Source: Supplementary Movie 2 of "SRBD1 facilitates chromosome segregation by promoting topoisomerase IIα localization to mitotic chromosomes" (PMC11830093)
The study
The authors ask what SRBD1, a little-studied histone and nucleic acid binding protein, does during the cell division cycle. In human HCT116 colorectal carcinoma cells they tagged both SRBD1 alleles with mAID-mClover, so that the drug 5-Ph-IAA rapidly degrades the protein. They film the chromosomes of living cells with and without it.

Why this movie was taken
It is the vehicle control for degron clone 2. Cells were held in late G2 with the CDK1 inhibitor Ro-3306 for 16 h, treated with DMSO for 1 h (no 5-Ph-IAA, so SRBD1 is not deliberately degraded), washed, and released just before imaging. The only marker shown is histone H2B-mCherry (red), which labels chromatin; the spindle and cell outline are not labelled. Single panel, spinning-disk confocal, 60x oil objective. The methods state 12-16 z-planes 1 µm apart, every 2 min for synchronized cells. No clock or scale bar is visible in the two frames checked; file frames outnumber distinct images, so many are repeats.

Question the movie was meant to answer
How do the chromosomes of a control cell behave after release from the G2 block?

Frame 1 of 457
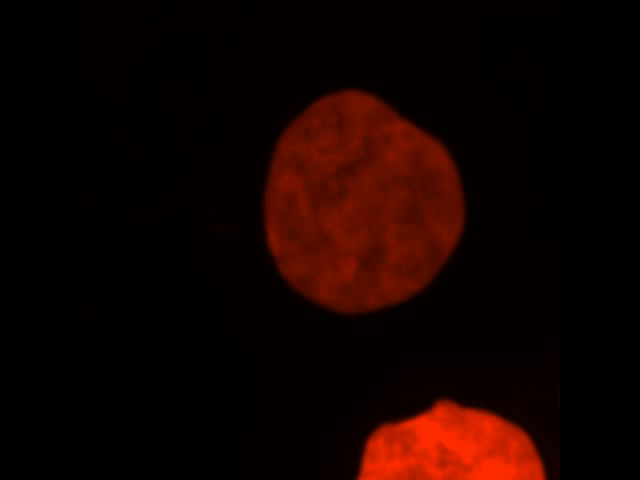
The system is a human HCT116 cell poised to divide, followed through its chromatin: H2B-mCherry sits in the nucleosomes, so its signal maps where DNA is and how tightly it is packed. By late G2 the genome has been replicated, and cyclin B-CDK1 is what normally commits the cell to mitosis. It activates condensins, which compact the sister chromatids, and drives nuclear envelope breakdown, so that spindle microtubules can capture, align and then separate the chromosomes. Ro-3306 holds CDK1 inactive; washing it out lets the kinase switch on. The experiment asks how this proceeds when SRBD1 is not deliberately degraded, as the baseline for the depleted cells.

At present the central cell still looks like G2. Its chromatin fills a large, smooth-edged nucleus as a fine mottled network, with no separate condensed threads, and the sharp boundary implies that the unlabelled nuclear envelope is intact. The darker patches are chromatin-poor, and some are probably nucleoli. CDK1 activity has therefore probably not yet risen enough to drive visible condensation. The neighbour, only partly in view, is also undivided; its much stronger signal most likely reflects higher H2B-mCherry expression, since its chromatin is not resolved into chromosomes either.

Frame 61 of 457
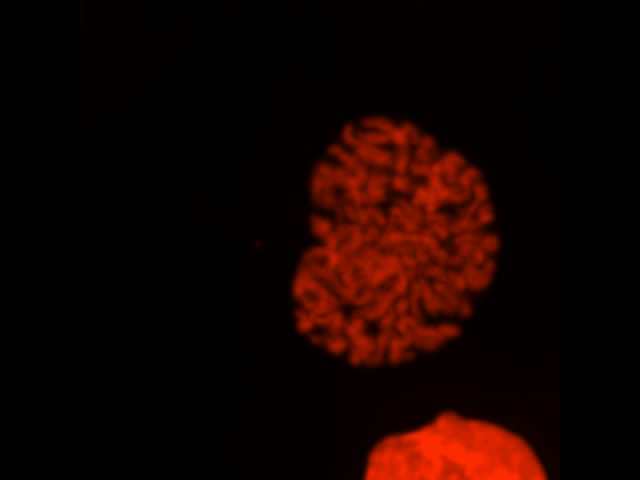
The central cell has entered prophase, probably because CDK1 activity has now risen after Ro-3306 washout. Its chromatin kept the G2-like mottling at first and turned only slightly grainier, then resolved quickly from a coarse speckle into separate, curving threads with dark gaps between them. The total DNA need not have changed: H2B-mCherry is being gathered into denser fibres as each replicated chromosome folds along its length. In other human cells, condensin II drives this early stage because it is already nuclear, whereas condensin I mostly gains access after envelope breakdown.

The chromosomes still fill a nucleus-sized territory and have not gathered or aligned, so this is late prophase or, at most, the start of prometaphase. A notch deepens on one side of the territory; centrosomal microtubules and dynein pulling on the envelope could cause it, but neither is labelled. The neighbour shows no threads, so entry is not synchronous between these two cells.

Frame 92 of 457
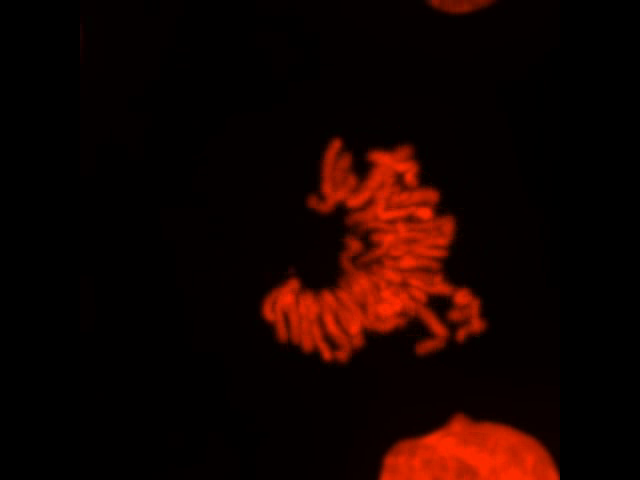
The cell has passed into prometaphase, and its chromosomes are now being drawn into order around a common centre, almost certainly by spindle microtubules. First the smooth nuclear outline broke up and chromosome ends splayed outward, implying that the envelope no longer confined them. The chromosomes then became shorter, thicker rods with brighter H2B-mCherry, consistent with further compaction, to which condensin I probably now contributes.

The notch opened into a chromatin-free bay, strengthening the earlier guess that centrosomal microtubules lie there. The chromosomes then lined up side by side in a curved band facing the bay, many arms lying across it. Only about 6-8 min have passed since the outline broke up, if images are 2 min apart, so this is better read as an open rosette than as a plate. In HeLa cells, kinetochores are first drawn to the sides of microtubules by dynein, gathering the chromosomes into such a rosette before they move to the equator [PMC5832872].

A few chromosomes at the ends remain outside this order, so not all have been gathered. Without a spindle marker, it is not settled whether the bay holds one pole, two close poles or more. The bright neighbour remains uncondensed.

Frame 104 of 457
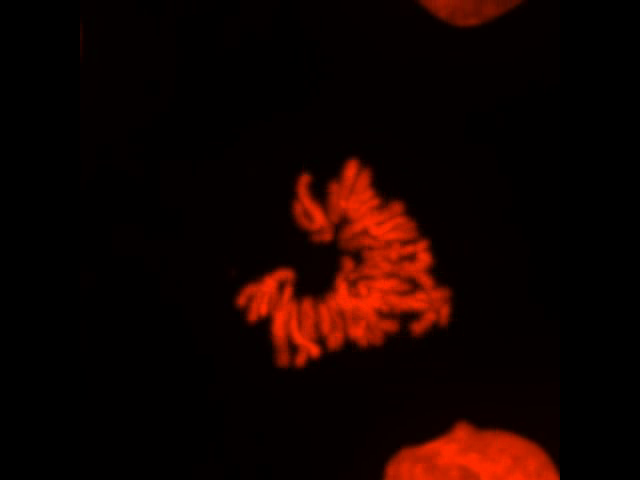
The chromosomes are still in prometaphase, and their rosette is closing into an incomplete ring around the chromatin-free bay. The two limbs have curled toward each other, the chromosomes that hung loose on the far side have been drawn in against the main mass, and many rods now point outward like spokes. A hairpin at one limb's tip has its bend toward the bay, as expected if the centromere is held inward while the arms trail.

This outward-pointing order strengthens the rosette reading. In other human cells, early prometaphase chromosomes form such a ring around the nascent spindle, with kinetochores held along the sides of microtubules [PMC5832872] and chromokinesins probably pushing the arms outward. A bipolar spindle seen nearly end-on would fit, but so would a single pole with unseparated centrosomes. The gap remains open and the sisters have not separated, so the spindle checkpoint is probably still active.

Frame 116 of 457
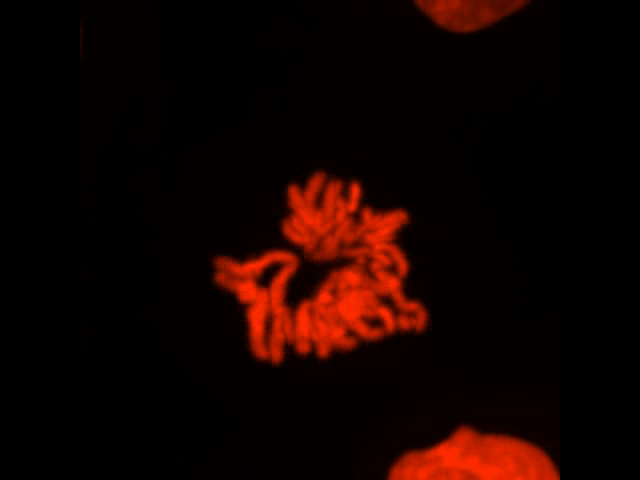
The cell remains in prometaphase, and its chromosomes are closing the ring while some move into its centre. The two limbs have drawn together, leaving only a narrow opening. The loose chromosomes of the upper limb first gathered into a tight fan with their arms outward. Chromosomes on the opposite side then pushed inward, reducing the bay to a slanting slit. At the other limb's tip, a V-shaped chromosome still points its bend inward, supporting the idea that centromeres are pulled while the arms trail.

In other human cells, the prometaphase ring fills in as kinetochores gain attachments to both poles and chromosomes slide into the spindle's middle, so this is probably congression. The once-parallel arms on the far side now curve and overlap in a dense patch, so the spindle may also be tilting, which alone could narrow the bay. Filling of the centre slightly favours two poles over one, without proving it. With no plate and no sister separation, the checkpoint is probably still holding off anaphase.

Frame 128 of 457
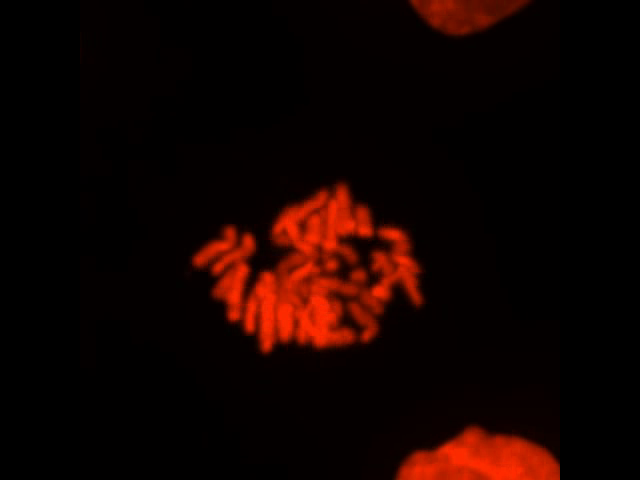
The cell is still in prometaphase, and its chromosomes are shortening while more of them occupy the middle of the spindle region. The long, looping arms of the limb beside the bay first gave way to an outward-pointing fan, while a chromosome appeared inside the bay. Short rods now lie across most of the former bay. The rods look straighter and stubbier throughout, which fits continued condensin-driven compaction, although arms tilting toward the viewer would also look shorter.

Filling of the centre supports congression, probably as kinetochores exchange side-on contacts for end-on attachments to both poles. The central rods are fainter than the rim, so they may overlap less or lie at another depth, and a rotating spindle could contribute. The ring itself has not stayed closed: the narrow opening beside that limb has widened again, to about the width it had four steps earlier, and a second dark space has opened on the far side. Closing of the rim is thus reversible, as expected if many attachments are still unstable. Neither a compact plate nor two separating sets have formed, so checkpoint signalling probably continues. Both neighbours remain uncondensed.

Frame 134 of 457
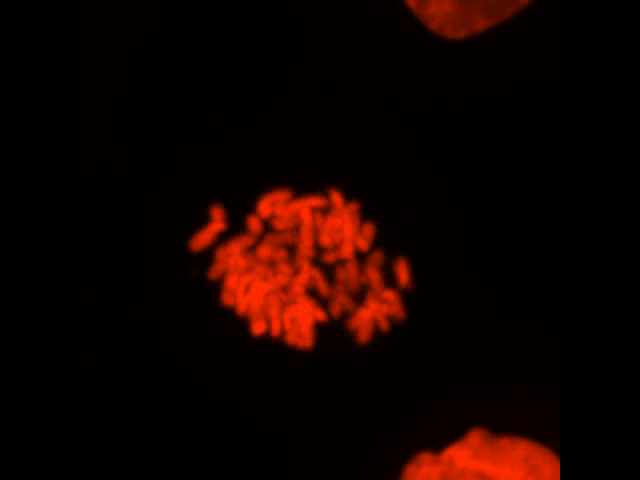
The cell is still in prometaphase, and its chromosomes have been reshuffled rather than drawn into a smaller group. The rearrangement appears in a single sampled step, probably about two minutes, so most chromosomes cannot be traced individually. The limb beside the bay has merged with the main mass and its gap has largely filled, while a new cleft has opened elsewhere on the rim. The array as a whole covers the same area as one step before, and is only marginally more filled, while its long axis has swung. Turning or tilting of the whole array, with chromosomes shifting within it, therefore explains the change better than steady congression. Many rods now look like short stubs or dots, which fits arms seen nearly end-on as much as further compaction.

One V-shaped chromosome, probably the one at the old limb's tip, has been left outside with its bend toward the mass, as if its centromere leads and its arms trail. Another short rod lies apart on the opposite side. In other human cells, even one unattached kinetochore can sustain the checkpoint, so these laggards could be delaying anaphase; their attachments are not visible.

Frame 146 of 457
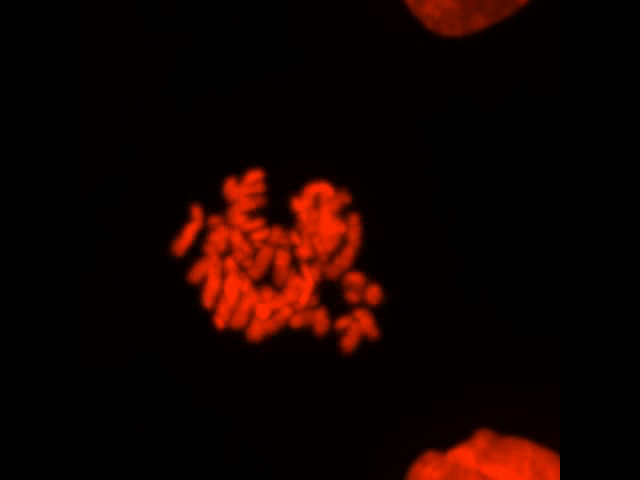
The cell remains in prometaphase, and its chromosome array is rearranging without settling into a plate. Over two sampled steps, the chromosomes first formed a rounded rosette around a small, partly occupied centre, with a few trailing from one edge. The rosette then opened: a deep cleft parted two limbs, and the trailing group became visibly separated from the main mass. The area the whole array spans has grown by about a tenth, so there is no net gathering here.

Spindle forces are probably still turning the array and moving chromosomes on unstable attachments. Tilting could also expose gaps that were hidden before. The detached group could be awaiting capture or held toward a pole, so a bipolar spindle, an unseparated pole or extra poles all remain possible.

The bent outlier stays outside the mass but looks straighter. With chromosomes still scattered and no coordinated sister separation, checkpoint signalling probably continues. Both neighbours remain uncondensed.

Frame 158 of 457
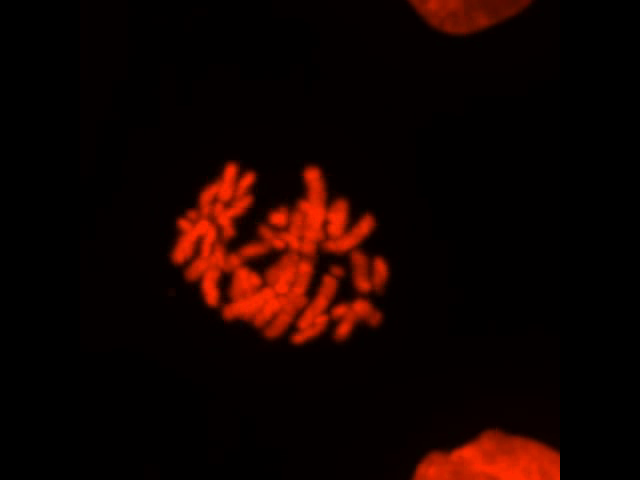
The cell is still in prometaphase, and its chromosomes are being regrouped and reoriented rather than gathered into a plate. First the cleft deepened until it nearly cut one limb away from the rest, and the long-standing outlier apparently rejoined that limb's outer edge, probably through microtubule capture, although its exact path cannot be followed. Then a rod came to span the cleft while the rest of the array loosened, with gaps opening between individual chromosomes.

In the small detached group, round dots became elongated rods within one step. That is too quick for decompaction to be likely, so these chromosomes have probably swung from end-on to side-on, supporting the view that much of the earlier stubbiness was tilt. The group itself remains apart, beside a three-armed shape that may be two overlapping chromosomes.

Such turnover fits kinetochore attachments being made and released, but whole-spindle rotation could contribute, and pole number remains unsettled. No coordinated sister separation is visible, and both neighbours stay uncondensed.

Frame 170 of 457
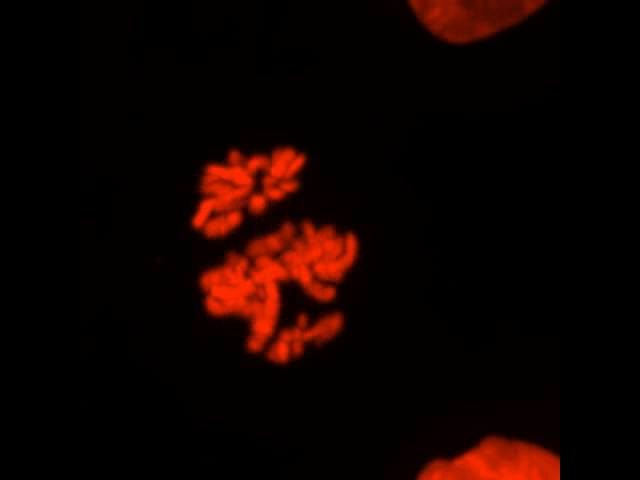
The cell is still in prometaphase, but its chromosomes have sorted into three groups, probably because spindle forces are drawing some toward a common middle while leaving others near the poles. First the limb pulled away from the main mass, the rod bridging the cleft was lost, and only a contact at the base remained. Within one further step that contact broke, leaving a separate fan around a small gap, with arms pointing outward as if centromeres were held toward a pole. The main mass condensed into a bent band, with the small detached group still on its far side.

The three groups also turned together, keeping their order, so the whole spindle probably rotated. A central band flanked by stragglers on both sides favours a bipolar spindle over a single pole, although extra poles remain possible. This is unlikely to be anaphase: the groups are very unequal and no matched sister sets are visible. The checkpoint is probably still active, and both neighbours remain uncondensed.

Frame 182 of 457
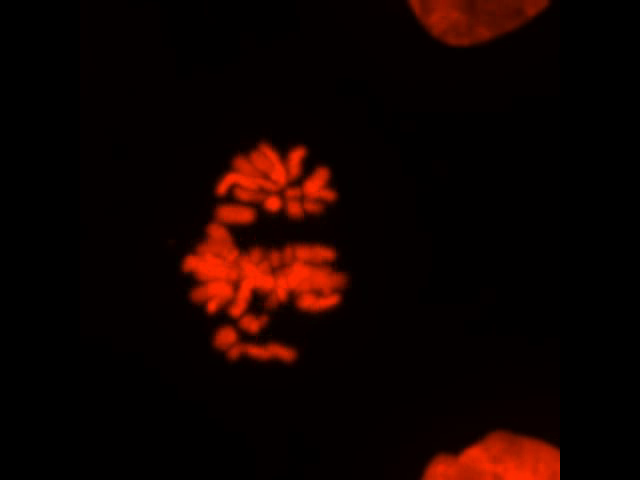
The cell is assembling a recognisable plate, although it remains in prometaphase because many chromosomes are still outside it. Over two sampled steps the bent central band straightened, and the long limb it had sent toward the small detached group shortened. Rods at the band's ends now point sideways, as expected if centromeres gather between two poles while arms trail at the spindle's edge.

The larger outlying group opened into a clear fan whose inner ends converge toward the plate while its arms spread away. This fits polar chromosomes held by dynein or short attachments around one pole, their arms pushed outward by chromokinesins. With the small group remaining beyond the opposite face, a bipolar spindle is now better supported, though still unproven. All three groups again turned together, consistent with spindle rotation.

One rod now lies between the fan and the plate's edge; it may be starting to congress, perhaps carried by CENP-E, but could simply be turning. No sister separation is visible, so the checkpoint probably still holds.

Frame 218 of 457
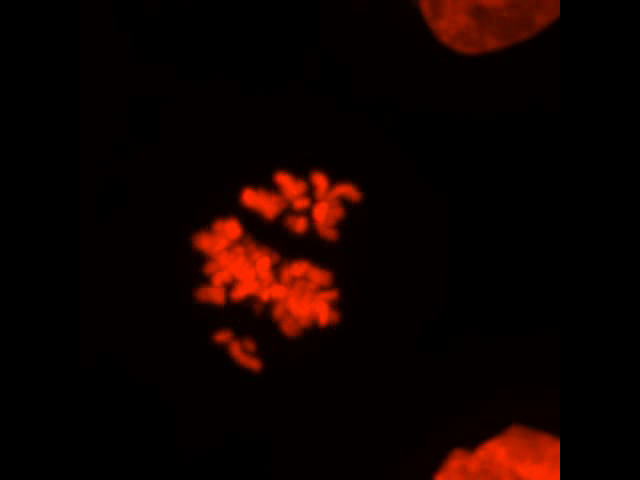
The cell is feeding its polar chromosomes into the plate, and it does so from both sides, which is the strongest support yet for a bipolar spindle. The rod lying between the fan and the plate went on to reach the plate's edge, so it was probably congressing rather than just turning. Other rods then left the fan along both flanks, crossed the gap one or two at a time over a few sampled steps, and apparently joined the plate's two ends. From the opposite small group, at least one chromosome also appears to have merged with the plate.

Both groups have shrunk, although overlap could hide some members. The chromatin-free space between fan and plate probably holds spindle microtubules; travel around its edges fits CENP-E carrying kinetochores plus-end-ward, but neither is labelled.

The plate remains broad and ragged, and the array turned again. Several chromosomes are still polar and no sister sets have separated, so the checkpoint probably still holds.

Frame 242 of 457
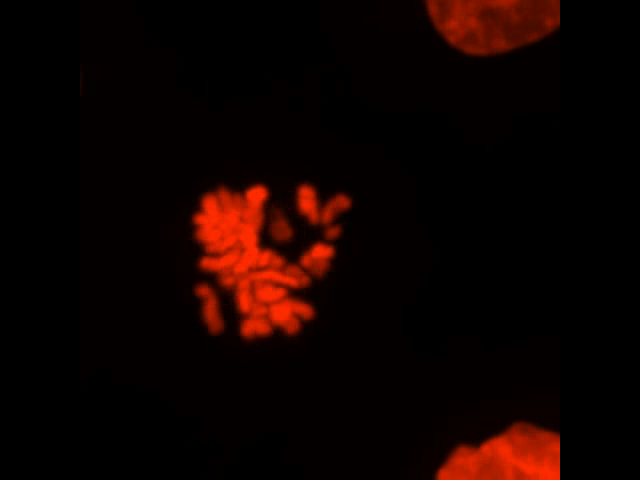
The cell keeps moving polar chromosomes into its plate, so prometaphase is advancing, though alignment is unfinished. The rod on the fan's near flank crossed first and merged with the plate's upper end. The fan then thinned, and the chromosome cluster on its far flank approached the plate's other side, leaving only a few rods out at the presumed pole. Beyond the opposite face, the small group has come down to one bent rod, now lying close beside the plate; its companions probably joined or are hidden.

A faint chromosome has appeared in the formerly dark space between fan and plate, probably at another depth. Some chromosomes may therefore congress through the spindle's middle as well as around its edges.

The plate has turned again, by about 35 degrees in four steps, and looks slightly broader and more open, with individual arms resolved. Tilt could explain this, so it need not mean alignment is being lost. The remaining stragglers probably still sustain the checkpoint; no sister sets have separated.

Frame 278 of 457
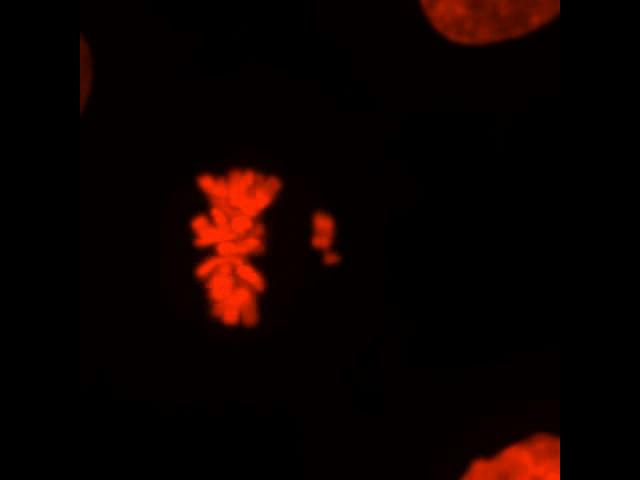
The cell has nearly completed congression and is now in late prometaphase, with an almost edge-on plate and only about two or three chromosomes still at one presumed pole. The bent rod beyond the opposite face was absorbed first, clearing that side. The faint chromosome in the gap apparently joined at about the same time. Next, a rod on the fan's near flank moved to the plate's upper end and merged. The far-flank cluster entered the lower half piecemeal, its last member disappearing within one step, probably into the plate.

The plate became straight and narrow within a few steps, supporting the idea that its earlier breadth was partly tilt, and its orientation has since changed little. Chromosomes in the plate now probably have opposed attachments, their arms splaying toward both sides.

The remaining group, including a small body there since the last note, keeps its distance from the plate, so dynein or attachment to one pole probably holds it. It could sustain checkpoint signalling; sister sets have not separated.

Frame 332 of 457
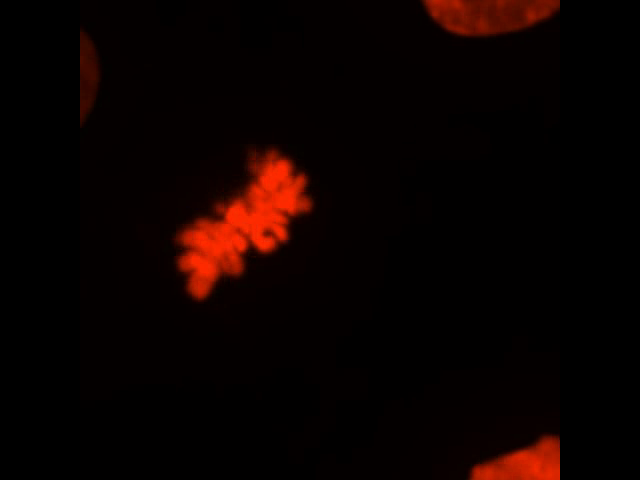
The cell has apparently brought its last polar chromosomes to the plate and now looks like metaphase, the state in which the checkpoint could be satisfied. The rod and small body first moved closer while their H2B-mCherry signal faded, probably because they shifted in depth. The rod then swung until one end nearly touched the plate, as expected if its centromere led, perhaps under CENP-E. Within one further step both disappeared. The rod probably merged with the plate, but the small body's fate is less certain because it may have left focus. Any hold at the pole was therefore temporary for the rod.

The whole plate then turned steadily over the next steps while staying compact. Astral microtubules pulled by cortical dynein probably rotate the spindle, although whole-cell rotation is possible. Arms still project from both faces, including a curled one near the middle, but no sister sets have separated. Anaphase has not begun, so the checkpoint may still be active or only just switching off.

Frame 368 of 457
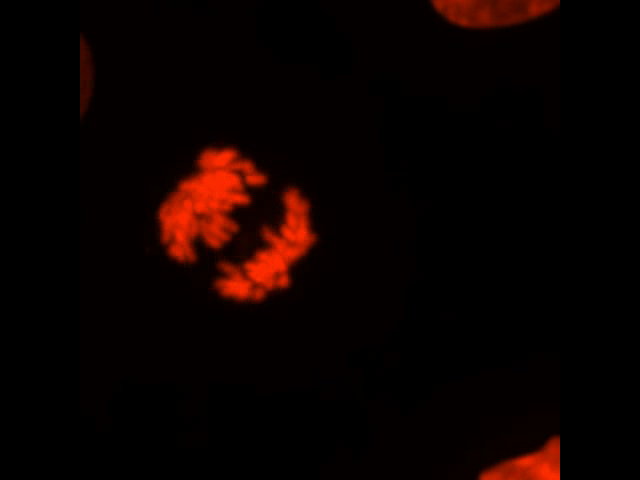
The cell has entered anaphase: its sister chromatids have come apart and are being pulled to opposite poles. The plate first kept its position and bar shape for several sampled steps, but alignment was not quite still: a blurred body showed at one end, a small one beside one face, and for one image a short rod stood clear of that face. The rod was back with the plate, or out of depth, one step later. It may have been a chromosome oscillating or not yet firmly held, or one brought into view by tilt.

Sisters parted only about two steps after that rod was seen. Within one step the plate opened into an oval of thinner, fainter threads lying mostly along the spindle axis, as expected when each chromosome splits into two chromatids with half the DNA each. Over the next two steps a gap opened and widened between two sets, their arms trailing toward the middle.

Such synchrony implies that the checkpoint was satisfied and APC/C-Cdc20 destroyed securin, freeing separase to cut cohesin. Shortening kinetochore fibres probably pull the sets, with spindle elongation contributing. Two opposed sets settle my earlier doubt: the working spindle is bipolar. They look unequal in width, probably through tilt. No obvious bridge or lagging chromatid spans the gap, so this control cell seems to be resolving its sisters well, although fine DNA threads could escape detection.

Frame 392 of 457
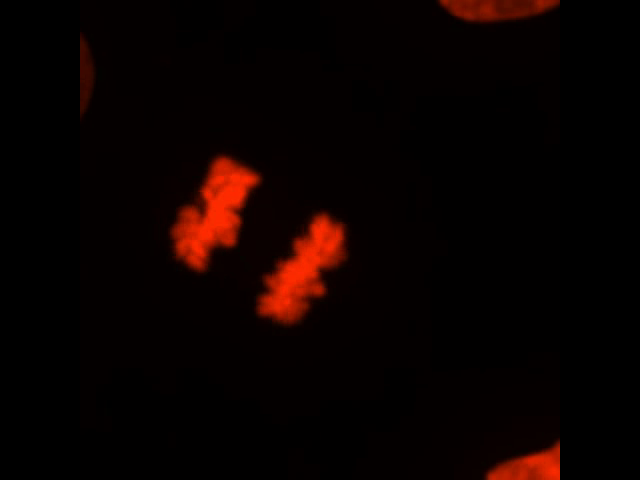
The cell is in mid-to-late anaphase, carrying its two sister sets farther apart while each set draws together into a compact bar. The centre-to-centre spacing has grown by roughly a third over about four sampled steps. Kinetochore-fibre shortening and spindle elongation could both contribute, but without labelled poles they cannot be separated.

The broader set narrowed first, and the two are now similar in size, supporting my view that their earlier inequality was mostly tilt. Arms that trailed into the gap were drawn in, and individual chromatids became harder to resolve. In other human cells, anaphase chromosomes shorten further and cluster as CDK1 activity falls, with Ki-67 helping them stick together; this may be happening here, though overlap would also hide arms.

A faint patch in the gap early on vanished within a step, possibly an arm at another depth. No persistent bridge or lagging chromatid is visible, so this control's sisters appear to resolve cleanly. Neither set has yet rounded or decondensed into a nucleus.

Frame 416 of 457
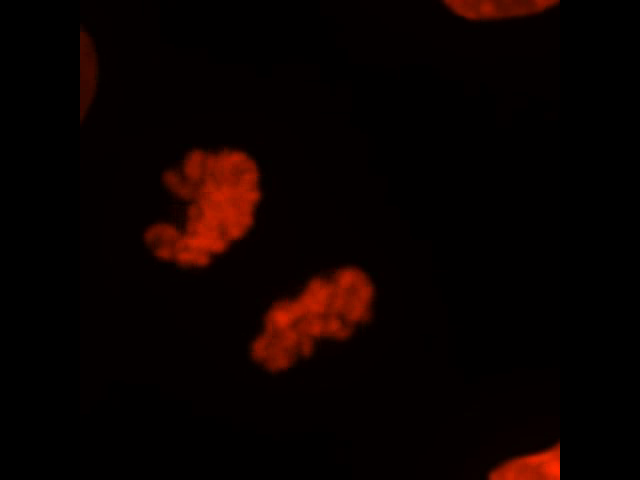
The cell has passed into telophase: its two sister sets are starting to decondense into daughter nuclei while still moving apart. Their spacing grew by roughly half over four sampled steps, and their common axis turned, so spindle elongation probably contributes, perhaps with movement of the daughter cells, which are unlabelled.

The H2B-mCherry signal in both sets dimmed as their bars widened and edges rounded, while the neighbours stayed similarly bright, so general bleaching is unlikely. Loosening chromatin explains this best, probably because phosphatases reverse CDK1 phosphorylation and condensin activity falls, although depth or tilt may add to it. Tilt could also explain why one set spread into a broad C while its sister stayed bar-like.

Both sets are indented on their outer sides, as expected if each wraps around its spindle pole. Nuclear envelope is probably reassembling over the smoothing surfaces, but is not labelled. No chromatin bridge or isolated fragment is visible, which supports clean segregation in this control.

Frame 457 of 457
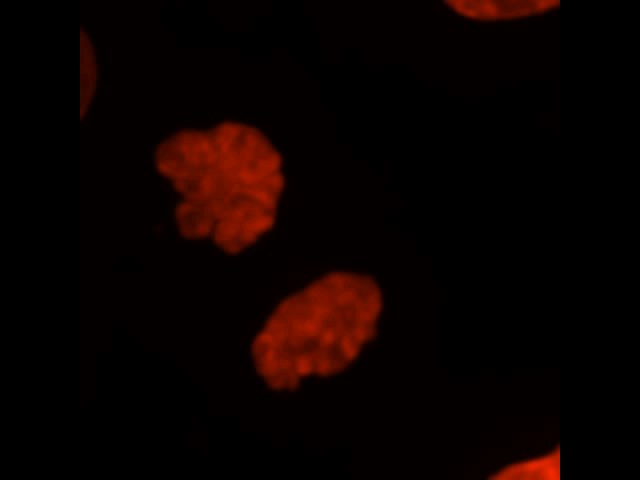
The cell is completing nuclear reformation: both sister sets have become rounded, expanding daughter nuclei in late telophase. Their H2B-mCherry dimmed while their areas grew, and rods gave way to a fine mottled texture, consistent with continued decondensation. The C-shaped set's hollow filled in over several steps, leaving a lobed nucleus; its sister went from bar to oval, keeping a small notch. Import through rebuilt nuclear pores probably drives the swelling. The spacing grew early and then levelled off, so spindle elongation has probably ended. Cytokinesis cannot be judged without a cell-outline marker.

No bridge joins the nuclei, so the bulk chromatin resolved cleanly. A very faint speck recurs beside the lobed nucleus. A similar one already lay outside the G2 nucleus and reappeared at the edge of the chromosomes through mitosis, so it is probably a particle that predates division rather than a missegregated chromosome.

This control therefore completes segregation, but if distinct images are 2 min apart, about 95 min passed between loss of the nuclear outline and sister separation. Unsynchronised HCT116 cells took about 23 min from rounding to anaphase [PMC2719800], so the wait is long, perhaps a lingering effect of Ro-3306 or of imaging. One cell cannot define the baseline, and its neighbours never visibly entered mitosis.

